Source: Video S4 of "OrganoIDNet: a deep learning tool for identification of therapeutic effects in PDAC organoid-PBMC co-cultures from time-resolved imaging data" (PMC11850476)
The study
The authors grow organoids from human and mouse pancreatic ductal adenocarcinoma, image them live with or without blood immune cells (PBMCs) and drugs, and use a deep-learning program to outline and measure them.

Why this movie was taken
It is the no-drug control for the sandwich protocol, in which organoids are held between two Matrigel layers to keep a stable focal plane. Patient-derived organoids are filmed in a single field by bright-field/phase-contrast imaging (Incucyte). Grey is the unstained image; the green overlay is the program's mask on each detected organoid, not fluorescence. In the paper's health classification, green means healthy and red unhealthy, based on mean pixel intensity. The study's images were taken every 4 h for up to 100 h; no clock is printed here. 26 frames. Scale bar 200 µm.

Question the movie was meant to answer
How do untreated organoids behave over time in the sandwich culture?

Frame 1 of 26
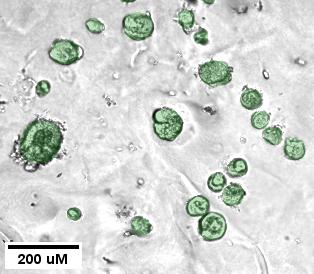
Pancreatic cancer cells from a patient are growing here as organoids, clonal or small-cluster epithelial balls held between two layers of Matrigel. This laminin- and collagen IV-rich gel stands in for basement membrane. In organoids of this kind, cells typically bind the matrix through integrins, set their basal side outward and may open a fluid-filled lumen inside. Growth then reflects both division and fluid secretion into that lumen, offset by cell death and shedding. With no drug or immune cells present, the film asks what this balance does by itself, the baseline against which treatment must be judged.

About twenty organoids are present, mostly rounded and separate, from roughly 40 to 130 µm across, so they probably differ in founding size, growth rate or both. Several smaller ones have a pale centre inside a darker rim, consistent with a lumen walled by epithelium. Others look granular throughout, and are either solid or packed with cells and debris. The largest is dense in its core and ringed by dark fragments, probably shed or dying cells. One central organoid is deeply cleft, either folded or two fused structures. The program's mask places them all in its healthy class, if that coding applies here; it is an intensity-based call, not a direct viability test.

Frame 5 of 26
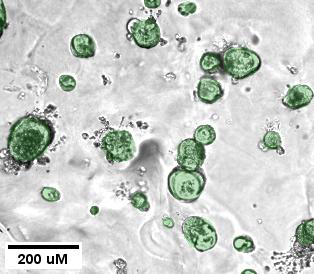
The organoids are on the move and pressing together, so contacts form before it is clear that any tissues join. The touching pair low in the field became a single larger outline by the next frame. Two frames later two bodies flanked that spot: a cyst that reached roughly 105 µm across, with a thick wall and a pale lumen holding dark debris, and a granular oval below it. Overlap in depth therefore explains the single outline better than lasting fusion. In related bile-duct cancer organoids, true fusion means that touching monolayers open a passage joining their lumens (PMC7903752), which is not visible here. Two members of the nearby trio also pressed together into an elongated body that now abuts the cyst.

Further up, two neighbours closed on the large organoid by about 60 µm in one frame while others stayed apart. Such different paths argue against simple stage drift; cell traction and gel deformation are probable causes.

The cleft organoid lost its furrow, then became granular and ragged among fragments. That fits shedding, lumen collapse or death, although the mask still includes it. Turnover therefore seems to occur without drug.

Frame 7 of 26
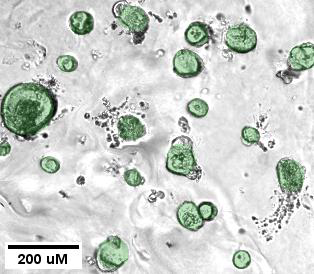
Untreated organoids here gain and lose volume quickly, so size is tracking lumen fluid as much as cell number. The largest widened from about 130 to 160 µm within one frame, with a pale space opening around its dark core. That nearly doubles its volume if spherical, so ion-driven fluid secretion is a likelier cause than division. Among the upper neighbours, one shrank and then refilled, while the biggest swelled, then became smaller and creased. This fits leakage or rupture followed by resealing, though shifts in focal depth may contribute.

The low cyst lost its round lumen and became an angular body with a clear blister and expelled debris, probably after joining its neighbour. Other contacts proved temporary: the small organoid above it and the upper pair came apart. The ragged central organoid kept shrinking.

Organoids, debris and gel marks also shifted together, by about 40 µm and then 30 µm, as when the well is repositioned between visits. Only motion beyond that shared shift, such as these separations, can reflect cells or gel.

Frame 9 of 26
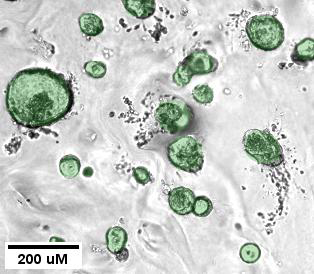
Fluid filling now diverges between neighbours, so inflation and collapse run side by side without drug. The largest organoid widened from about 160 to 190 µm, mostly in the first step, while its dark core stayed beside the lower wall. Cells or debris retained in an expanding lumen would look like this. The creased upper organoid refilled to a smooth sphere about 105 µm across, supporting resealing over lasting damage. The lowest pale cyst instead shrank to a compact body with a dark clump at its edge, suggesting leakage or shedding.

Contacts also continue. Near the debris trail, a small organoid approached its larger neighbour and the two became one elongated outline, either fusing or overlapping in depth. The ragged central organoid now carries a pale lobe where a small body approached, so joining is as plausible as recovery. The long-touching lower pair remains distinct.

A dark ball left unmasked earlier is now masked, so a detection gain need not be a new organoid.

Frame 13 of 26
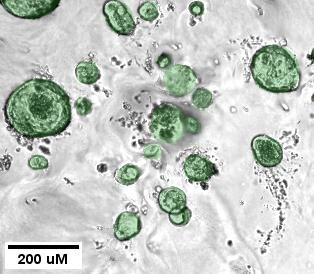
The largest organoid now behaves like a leaky pressure vessel. It dipped to about 165 µm, refilled to about 215 µm over the next two frames, then fell back to about 180 µm with concentric folds around its core. Filling followed by abrupt loss fits fluid secretion until the epithelium leaks; its similar start and end widths would hide this cycle. In pancreas and bile-duct cancer organoids, cultures likewise inflate, suddenly collapse and expand again (PMC7903752). The upper cyst instead widened from about 105 to 135 µm, so the cycles are not synchronised.

Below the ragged central organoid, its neighbour developed a clear lobe, enlarged, then shrank abruptly to about 80 µm amid fresh debris, consistent with rupture and shedding. Beyond the debris trail, a small pale cyst blurred with dark cells gathered at one edge, then left a granular patch fixed in the gel for the last three frames. A remnant that keeps its place favours lysis over loss of focus.

By the debris trail, the double outline became one smooth wall, favouring fusion over overlap. The lower pair's outlines now cross, indicating overlap in depth.

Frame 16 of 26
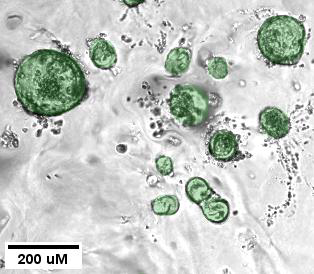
Inflation and collapse are reversible here, and they belong to individual organoids. The largest organoid widened from about 180 to 215 µm, fell to about 155 µm, then reached about 200 µm. The central one shrank to about 70 µm, with clear space around it, and regained a broad pale lobe one frame later. Fluid leakage and refilling through a resealed epithelium could explain both. The upper cyst held near 135 µm through the same collapse, so no general change of scale or focus produced it. Focus still matters locally: a small neighbour went granular and unmasked, then smooth again, which suits a focus change better than death and regrowth.

The whole field, debris trail included, jumped by about 40 µm and then back by about 95 µm, as repositioning would do.

The ruptured organoid below the centre partly refilled, then contracted to about 80 µm with nested folds, as expected of a slack wall. The lower pair ends as two lobes joined at a narrow waist, in contact without a visible shared lumen. The debris-trail organoid stayed comparatively stable.

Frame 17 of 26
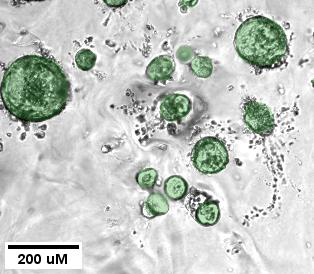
The central organoid has probably emptied its lumen again. It fell from about 110 to 90 µm, its broad pale lobe condensed into a small chamber, and a clear gap now separates it from a faint curved contour in the gel, with a dark clump beneath. Such a gap suggests Matrigel holding the shape of the swollen wall, so the shrinkage looks more physical than focal. Its slack neighbour below did the opposite, refilling from about 80 to 100 µm as its folds smoothed out, so the wall evidently can hold fluid again.

The lower pair parted beyond their shared field movement, leaving dark debris beside one, so they had adhered without fusing. The debris-trail organoid, stable until now, became oval and ragged at one end, perhaps from shedding or protruding cells. The newly masked smooth ball near the upper pair matches a blurred, unmasked body seen before, not a new organoid.

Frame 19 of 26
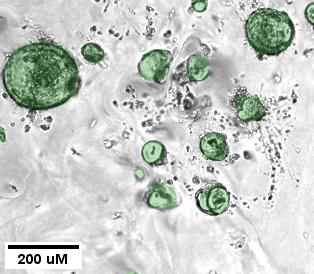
The largest organoid and the slack one below the centre both keep filling and emptying. The first widened from about 190 to 230 µm, then became an oval of about 210 by 195 µm. The second reached about 115 µm before dropping to 80 µm around a small dark cavity, with fragments beside it. Renewed leakage from a stressed epithelium fits both, with the fragments suggesting shedding.

The debris-trail organoid rounded to about 70 µm, with its ragged end now a dark cluster outside the mask. It then showed pale lobes, favouring shed cells over protrusion, with probable lumen reopening.

The central organoid left its pocket and debris behind, moving roughly 85 µm toward the upper pair in one frame, against the shared field movement. It could have migrated, as some gut organoids do through Matrigel at 10–20 µm/h (PMC6514079), or been pulled by gel recoil. One body now sits where it and a pair member had been, so fusion and loss from focus both remain possible.

Among the lower group, a second lobe appeared beside vacuolated debris, then two outlines nested, which could be overlap or incomplete fusion.

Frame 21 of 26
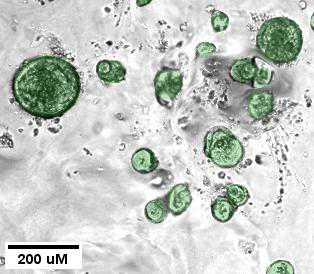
Contacts between these organoids often hold without fusion. The nested outlines in the lower group first gave way to a round body beside a clear blister, then to two touching organoids of about 60-70 µm with separate walls, so overlap in depth now explains the nesting better than incomplete fusion. Their larger neighbour likewise became pear-shaped, then two bodies. Near the upper debris, the single body became two, weakening the earlier fusion reading. These two then travelled together by about 85 µm relative to the field, ending beside the debris-trail organoid, which barely moved; migration or local gel pull could carry them. One now shows a cell mass beside a clear blister, perhaps a retracted wall or leaked lumen fluid held by the gel.

Filling and leakage also continue. The largest organoid swelled to about 225 µm, then fell to about 185 µm with a contour inside its rim, as a slack wall would show. The slack organoid below the centre instead refilled over both steps, from 80 to about 110 µm, keeping folds on one side. The small pale organoid lost its mask as a blurred body appeared nearby, suggesting loss of focus rather than death.

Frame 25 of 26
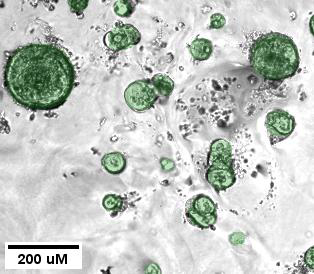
Two organoids now share one outline without clearly sharing a lumen, and the joined body collapses. The blistered organoid beside the upper debris gained a second half and became one rounded body. Its partner was probably the debris-trail organoid, which vanished from its place just beneath, though the blistered body's former companion is also possible. The new body swelled to about 120 µm with a line dividing its lumen in every frame, as a retained double wall would do, although a fold could look similar. As it swelled it moved about 100 µm relative to the field over two frames. One frame later it was about 80 µm and creased, with clear space alongside, consistent with rupture and fluid loss from a gel pocket.

The largest organoid held near 190-195 µm, jumped to about 240 µm, then fell to about 200 µm. The slack organoid shrank, elongated and now has two lobes joined at a waist; a neighbour attaching, or overlapping in depth, is as plausible as constriction.

In the lower group, one member left its partner and shrank to about 50 µm before its mask vanished. The small body now nearby may be its remnant. The other two are nested again, so partial fusion remains possible.

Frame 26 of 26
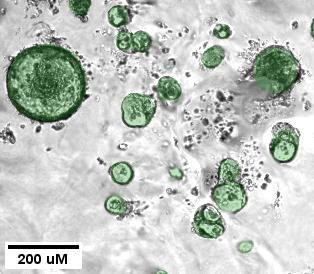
The organoids end the film still filling, leaking and separating, so the untreated culture never settles. The largest refilled from about 200 to 225 µm around its dark core. In the waisted body, mainly the lower lobe inflated, from about 75 to 100 µm; fluid held on one side implies separate lumens, favouring an attached neighbour over constriction. The collapsed, creased organoid near the right-hand edge opened a round pale lumen beneath a second, granular compartment, so part of its wall apparently still seals. Fluid in only one half supports a retained wall between joined organoids, with the granular part made of shed or compacted cells.

Near the largest organoid, the small double body seen with overlapping outlines now resolves into two touching organoids of about 50-60 µm with their own walls, another contact without complete fusion. The central pair also parted, and the larger member creased.

Over the film the largest organoid gained lasting volume while many neighbours stayed small, so a single time point could mistake a filling phase for growth, or a leak for drug toxicity.

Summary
Pancreatic cancer organoids are epithelial shells in gel. Their size reflects cell division, fluid secreted into the lumen, leakage and shedding. Times assume 4 h per frame; no clock is shown. The field is repositioned by up to about 95 µm between frames, but debris and gel marks change steadily enough to support the frame order.

About twenty organoids, 40–130 µm wide, were present at the start. By frame 9 (about 32 h) the largest had reached 185 µm around a dark core while the central organoid became ragged amid debris. Between frames 9 and 25 the largest swelled and shrank repeatedly, reaching about 230 µm at frame 18 and 240 µm at frame 24. The organoid below the centre collapsed to 80 µm more than once and refilled to about 110 µm by frame 21, as expected if fluid escapes and the wall reseals. The upper-right organoid widened from about 80 µm at the start to 135 µm by frame 13 and kept most of that size. Neighbours touched and often parted; one small group travelled about 200 µm relative to the field between frames 20 and 24. At frame 26 (100 h) the largest measured about 225 µm, many others remained small, and debris was more widespread.

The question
Partly answered. Untreated organoids persist and masked area rises by roughly 60% (frame 1 to 26), but most of that gain is the single largest organoid. The upper-right one also enlarges lastingly, while typical organoids stay near 55-60 µm, swell, crease or shed. One small cyst probably lysed, leaving a fixed granular remnant (frames 10-23). About eighteen masked bodies remain in frame 26, but organoids enter, leave and overlap, so this is not a survival count. The mask stays on ragged and creased organoids, so it does not by itself show health. Some organoids blur or overlap, so the sandwich did not hold everything in one plane. One field, without a viability dye or treated comparison, cannot separate growth from swelling or define drug effects.

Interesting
1. Neighbours swell and shrink out of step (frames 9–26), suggesting each wall sets its own balance of secretion and leakage. The largest lost about 12–27% of its width in single frames (10, 13, 15, 21, 25) while the upper-right organoid did not fall in step. Similar inflation and sudden collapse is known in pancreas and bile-duct cancer organoids (PMC7903752). Confidence that the cycles are real is fairly high; their rate is uncertain, because 4 h sampling could miss faster ones. Test with faster three-dimensional imaging, a fluorescent dextran in the medium to detect leaks, and CFTR activation or inhibition to alter secretion.

2. The largest organoid keeps a dark core while its volume rises perhaps five- to sevenfold, if spherical (frames 1–26). The core could be shed dead cells trapped in the lumen or a living inner mass. I am confident it persists, unsure what it is. Test with a caspase reporter, a membrane-impermeant death dye, EdU and confocal sections.

3. Touching organoids often keep separate walls and later part (frames 16–21, and the small pair near the largest in frame 26); one joined body kept a line across its lumen (frames 22–24). Basement membrane between them may block cadherin contact and lumen joining. Confidence is low to moderate, since depth overlap looks similar. Test with laminin and E-cadherin staining, and two-colour organoids with lumen dye transfer.

